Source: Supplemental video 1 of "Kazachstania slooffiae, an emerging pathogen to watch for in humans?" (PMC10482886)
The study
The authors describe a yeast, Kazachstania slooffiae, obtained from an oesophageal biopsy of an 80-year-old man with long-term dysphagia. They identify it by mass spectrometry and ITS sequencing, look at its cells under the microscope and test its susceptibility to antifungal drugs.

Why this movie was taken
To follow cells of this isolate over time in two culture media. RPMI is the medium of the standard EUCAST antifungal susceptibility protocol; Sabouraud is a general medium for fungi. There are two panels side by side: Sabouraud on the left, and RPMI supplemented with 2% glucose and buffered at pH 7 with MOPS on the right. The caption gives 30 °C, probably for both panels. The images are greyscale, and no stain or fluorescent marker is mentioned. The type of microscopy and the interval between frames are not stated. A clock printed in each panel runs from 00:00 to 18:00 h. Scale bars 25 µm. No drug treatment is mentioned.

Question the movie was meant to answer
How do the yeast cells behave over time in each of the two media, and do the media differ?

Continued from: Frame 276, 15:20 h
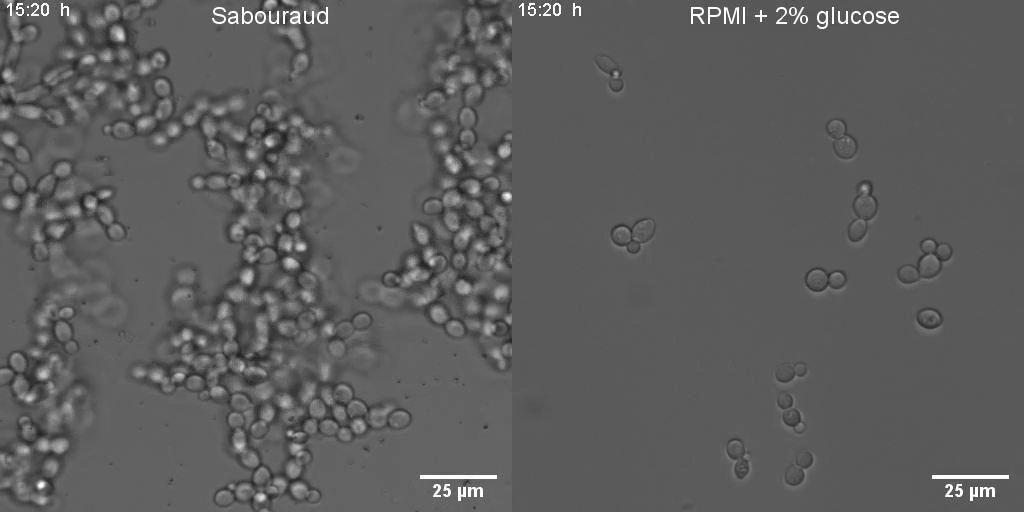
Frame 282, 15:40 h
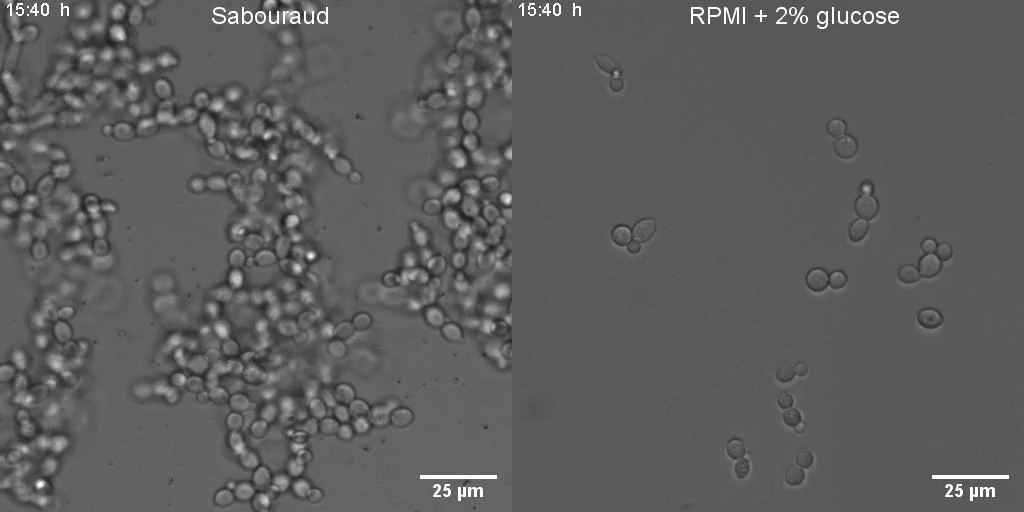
The Sabouraud yeasts are still budding, but the main change is again whole branches rolling as crowded clusters shift. An arm of the central upper cluster, mostly blurred at 15:20, swings into focus by 15:30 as a chain ending in a small bud. Its sudden appearance in open medium reflects descent of ready-made cells, not twenty minutes of division. Across the gap, a side branch's terminal pair turns upright in the same step without parting, so the cells' junctions hold under load.

Between 15:30 and 15:40 the upper side of the lower cluster reshuffles and one arm blurs, while its lower chains barely move, so the slip is local. The arm abutting the upper-left colony's terminal chain stays there. That chain's end bud enlarges slightly, from about 2 to 3 µm, showing that growth continues. Elongated cells come into view at that colony's edge; reorientation is likelier than rapid elongation.

In RPMI, a faint outline now reaches just beyond the far end of the older daughter in the pair that rebudded. It could be the daughter starting its own bud, or tilting; no other group changes measurably.

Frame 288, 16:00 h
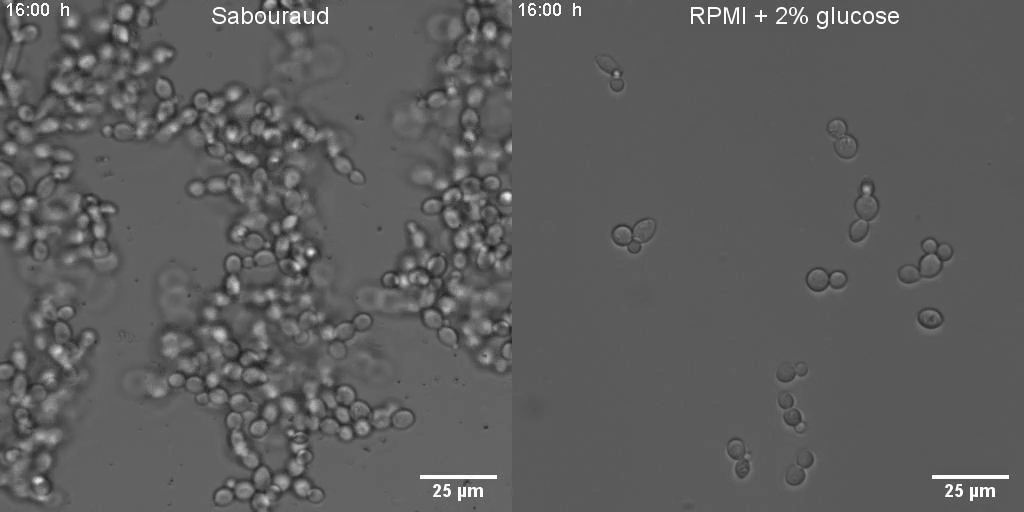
The Sabouraud yeasts are still starting and enlarging buds while parts of their colonies slip. At the end of the right-hand colony's lower pair, the pointed tip of the last cell becomes more distinct while the pair barely turns. If this is the edge cell noted at 15:20, an emerging bud is now likelier than a tapered pole seen in profile. In the central colony, a small bud between two oval cells also looks slightly larger. Continued wall delivery would explain both, although the oval cells shift a little as well.

Between 15:50 and 16:00, the lower cells of the right-hand colony's upright chain blur while its upper cells stay recognisable, so the chain probably bends at a junction between cells. A branch also comes into view beside the lower-left colony by 15:50, again too fast to be newly divided cells.

In RPMI, the outline beyond the pair's older daughter advances gradually to about 1 µm, which suits slow bud growth better than a sudden tilt, though it is out of focus. Other groups keep their form without visible lysis, but this cannot establish that the quiet cells are viable.

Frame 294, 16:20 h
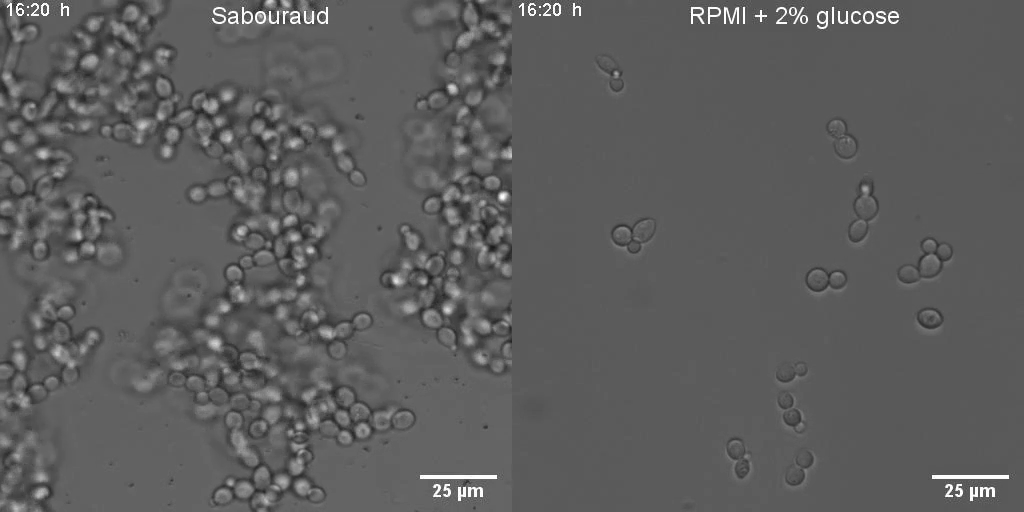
The Sabouraud colonies again change mainly by slipping and pivoting, too quickly for twenty minutes of budding to explain. In the central colony, a round cell at the edge drops about 3 µm by 16:10 with the cell below it, then holds that position. The small cell beside it stays against its oval neighbour, so it is probably that neighbour's bud, while its contact with the round cell is either flexible or mere touching.

By 16:10 a blurred branch beside the right-hand colony has also gone, probably tilted away. Between 16:10 and 16:20, an end pair in the upper arm turns downward into focus still joined, and a row of cells sharpens beside the lower-left colony as blurred cells below fade. The lower cluster's outer chains barely move, so these slips are local. No bud enlarges clearly enough to separate growth from turning.

In RPMI, the out-of-focus extension from the pair's older daughter is slightly longer; no other group starts a bud or measurably enlarges one.

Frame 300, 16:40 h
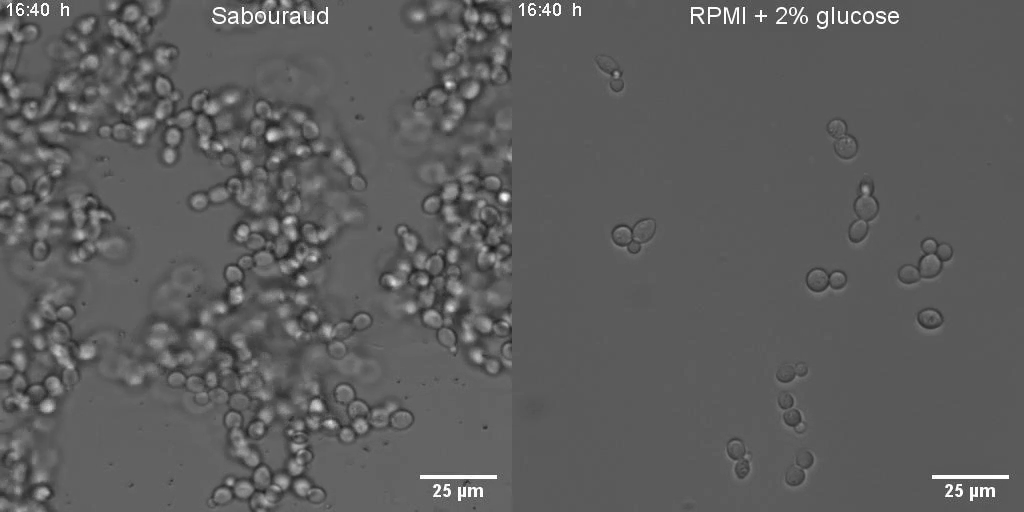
The Sabouraud yeasts are still shifting as joined branches in a crowded colony. In the central colony, a three-cell arm swings steadily through both ten-minute steps: its tip moves about 2 µm toward the lower cluster and its base about half as far, with no gap opening between cells. That fits a connected chain pivoting, perhaps pushed by growth deeper in the colony.

The lower cluster's upper side changes faster. Two sharp oval cells there blur by 16:30, and rounded out-of-focus groups fill the area by 16:40, so branches have probably tilted or rolled upward. The row of cells just beneath hardly moves, keeping the slip local. A long chain at the central colony's far side also blurs along its middle while its end cell stays sharp. No bud growth can be separated from this turning.

In RPMI, the extension from the pair's older daughter now reaches nearly 2 µm past that cell's former edge, supporting a slowly growing bud. No other group starts a bud or measurably enlarges one.

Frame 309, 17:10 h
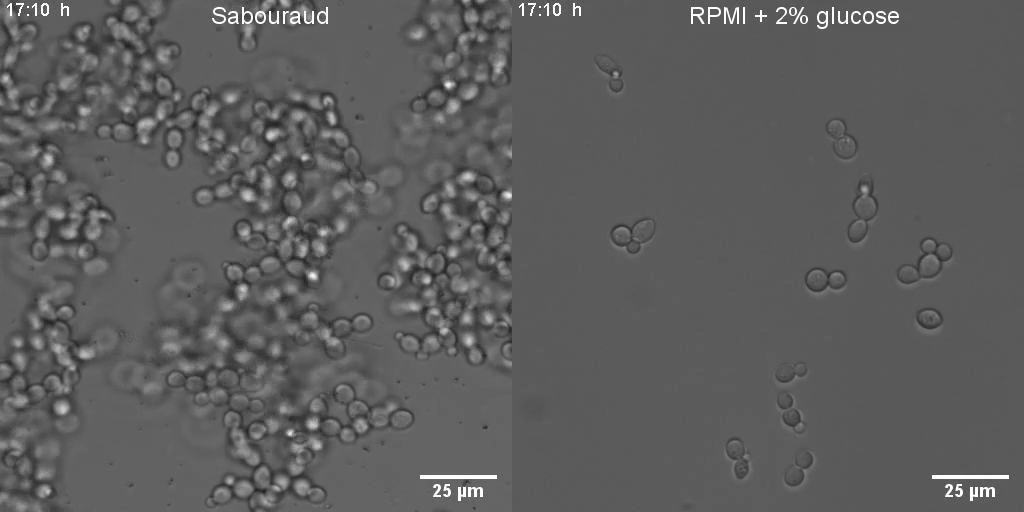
The Sabouraud colonies keep toppling in sudden local steps, which bring ready-made chains into view faster than budding could build them. In the central colony, the long chain blurred along its middle sharpens between 16:50 and 17:00, then shifts again by 17:10. In the right-hand colony, the lower pair holds its position until 17:00. By 17:10 a row of oval cells with small buds lies beside that spot, probably the pair's branch swung sideways. If so, the pointed tip was indeed a bud, though I cannot trace the cell through the jump.

Small buds at cell ends suggest that new cycles are still starting. One possible example is a tiny projection on the end cell of the row crossing the central colony, but that row also turned. Nearby outer chains of the lower cluster barely move, so the slips remain local.

In RPMI, the probable bud on the pair's older daughter remains but barely lengthens in this half hour; no other group starts a bud.

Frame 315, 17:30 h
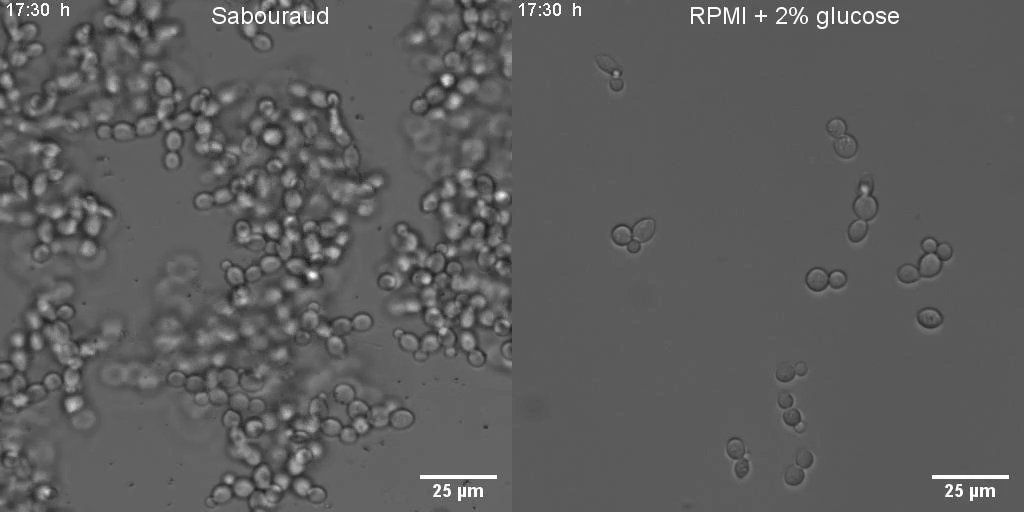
The Sabouraud yeasts are still starting new buds after more than 17 hours, so this crowded colony has not yet run out of what it needs to grow. On the end cell of the row crossing the central colony, the tiny projection noted at 17:10 is more distinct by 17:20 and a rounded bud of roughly 3 µm by 17:30. The row barely turns meanwhile, so rotation is no longer a good explanation and a new cycle is likelier, with secretion building wall at that pole.

Elsewhere, branches again shift in a sudden step, mainly between 17:20 and 17:30. In the upper-left colony's terminal chain, the third cell sharpens into line with the two end cells, probably by tilting down. The neighbouring upright pair stays joined and almost still. A pair at the upper edge also swings sideways without parting, consistent with persistent junctions.

In RPMI, the pair's older daughter keeps its out-of-focus extension, with little further lengthening; no other group starts a bud or measurably enlarges one.

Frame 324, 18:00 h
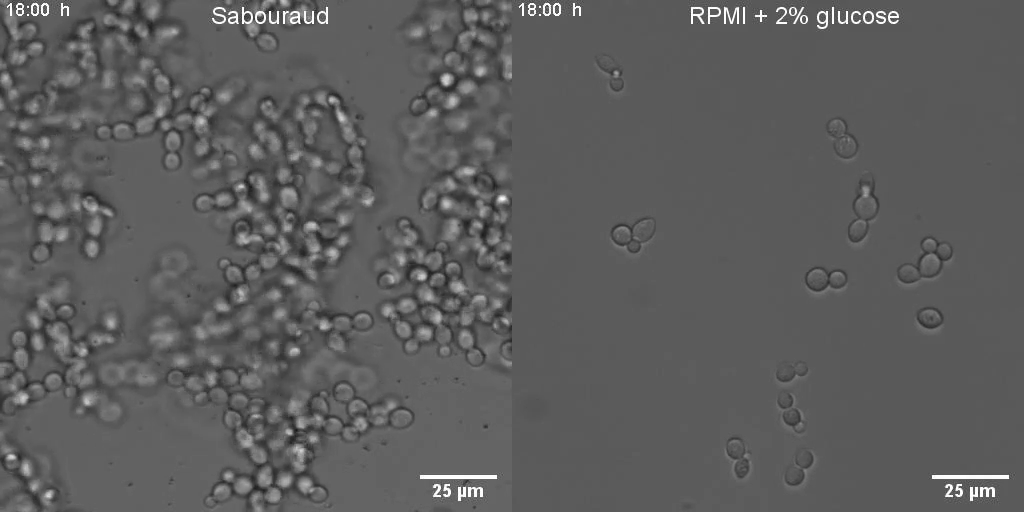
The Sabouraud colonies end the movie crowded and still shifting, while RPMI remains sparse. Most of the change comes between 17:30 and 17:40: the long chain at the central colony's far side swings outward into a straighter line, and a hanging arm of the lower-left colony shifts, too fast for new cells to have formed. Both then move less, and are nearly still in the last ten minutes. By 17:40 the far end of the central colony's row has also tipped, though its budded end stays in place, so the row probably flexes at a junction between cells. The right-hand colony rolls more cells into focus too. The rounded bud reported at 17:30 does not measurably enlarge, so this half hour alone cannot show continued growth.

In RPMI, the out-of-focus extension of one older daughter ends about 2.5 µm long, probably a third new bud. Only two of about eleven groups clearly started buds in 18 hours. Yet some unbudded mothers grew: the isolated pair's went from about 6.1 × 5.5 to 7.4 × 7.1 µm, roughly doubling its volume, while the oval cell stayed the same. RPMI therefore permits growth but delays or prevents budding. Drug-free controls might then be too sparse for a reliable susceptibility endpoint. Neutral pH and missing nutrients remain unseparated, and cells that never enlarged may not be viable.

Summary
*Kazachstania slooffiae* multiplies by budding: related yeasts commit to a cycle, then direct wall and membrane growth to one site. Both populations began sparse and gained some cells by settling, until about 01:00 in RPMI.

In Sabouraud, cells budded by about 00:50. Daughters soon became mothers: one isolated lineage budded at about 00:50, 03:00, 05:00–05:20 and again by 07:10, roughly every two hours. Cells stayed joined, probably by undigested septa or shared wall, forming branched clusters that grew upward and touched by 11:30. Later, branches pivoted in sudden local steps, so cells appearing then cannot be counted as new. Budding was still starting at about 17:20, so these cells had not exhausted their nutrients.

In RPMI, most groups made no new bud in 18 hours, but several of their cells slowly enlarged. Two mothers budded late, visible by about 05:30 and 07:30, and their buds took hours to approach full size. The older daughter of one of them probably started a bud from about 15:30, though out of focus. Neither population clearly formed true hyphae.

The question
The media differ strongly in this field. Sabouraud supports early, repeated, staggered budding into crowded clusters. RPMI leaves about nine of eleven groups without a visible new bud, and delays and slows the other two. It blocks budding more than growth: one unbudded mother went from about 6.1 × 5.5 to 7.4 × 7.1 µm, nearly doubling its volume. The frames at 00:00, 09:30 and 18:00 show the contrast best, and 14:20 shows late, slow RPMI buds beside dense Sabouraud colonies.

The movie answers clearly how these cells behaved, but only partly how the media act. It shows one field per medium, unmatched starting cells and uncountable late clusters. It cannot separate neutral pH from missing nutrients, tell whether cells that never enlarged were viable, or show whether a drug endpoint could be read at 24–48 hours.

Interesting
1. Sabouraud daughters remain attached, and whole branches swing without parting, while touching clusters can separate. This suggests incomplete cell separation rather than flocculation; in *Saccharomyces*, losing Ace2, which drives separation, gives similar branched clusters (PMC4309424). I am fairly confident of attachment, less of its cause. Calcofluor staining of septa, mild sonication, chitinase, and EDTA or mannose treatment would distinguish them. Clumping could also distort inoculum counts.

2. RPMI cells behave unequally: two mothers restart, some unbudded cells swell, and others, such as the lone oval cell and one pair, keep their size. I am confident of the enlargement, because unchanged neighbours in the same field argue against focus. Both clear restarts were mothers. In metal-starved *Saccharomyces*, mothers keep dividing while their daughters arrest in G1 yet recover in rich medium (PMC3658268), so a shortage carried through in reserves is one possible cause. Viability dye, transfer to Sabouraud, acidified or metal-supplemented RPMI, and single-cell volume measurements would test this.

3. Narrow, elongated cells at the upper-left Sabouraud field edge start as buds at about 03:10 and carry constrictions and bud-like tips by 07:10. They may be pseudohyphal, a form known for this species (PMC7922399). Confidence is moderate, because few cells show it at the edge of one field. Wider fields, nuclear and septum staining, and nitrogen-limited agar would test it.

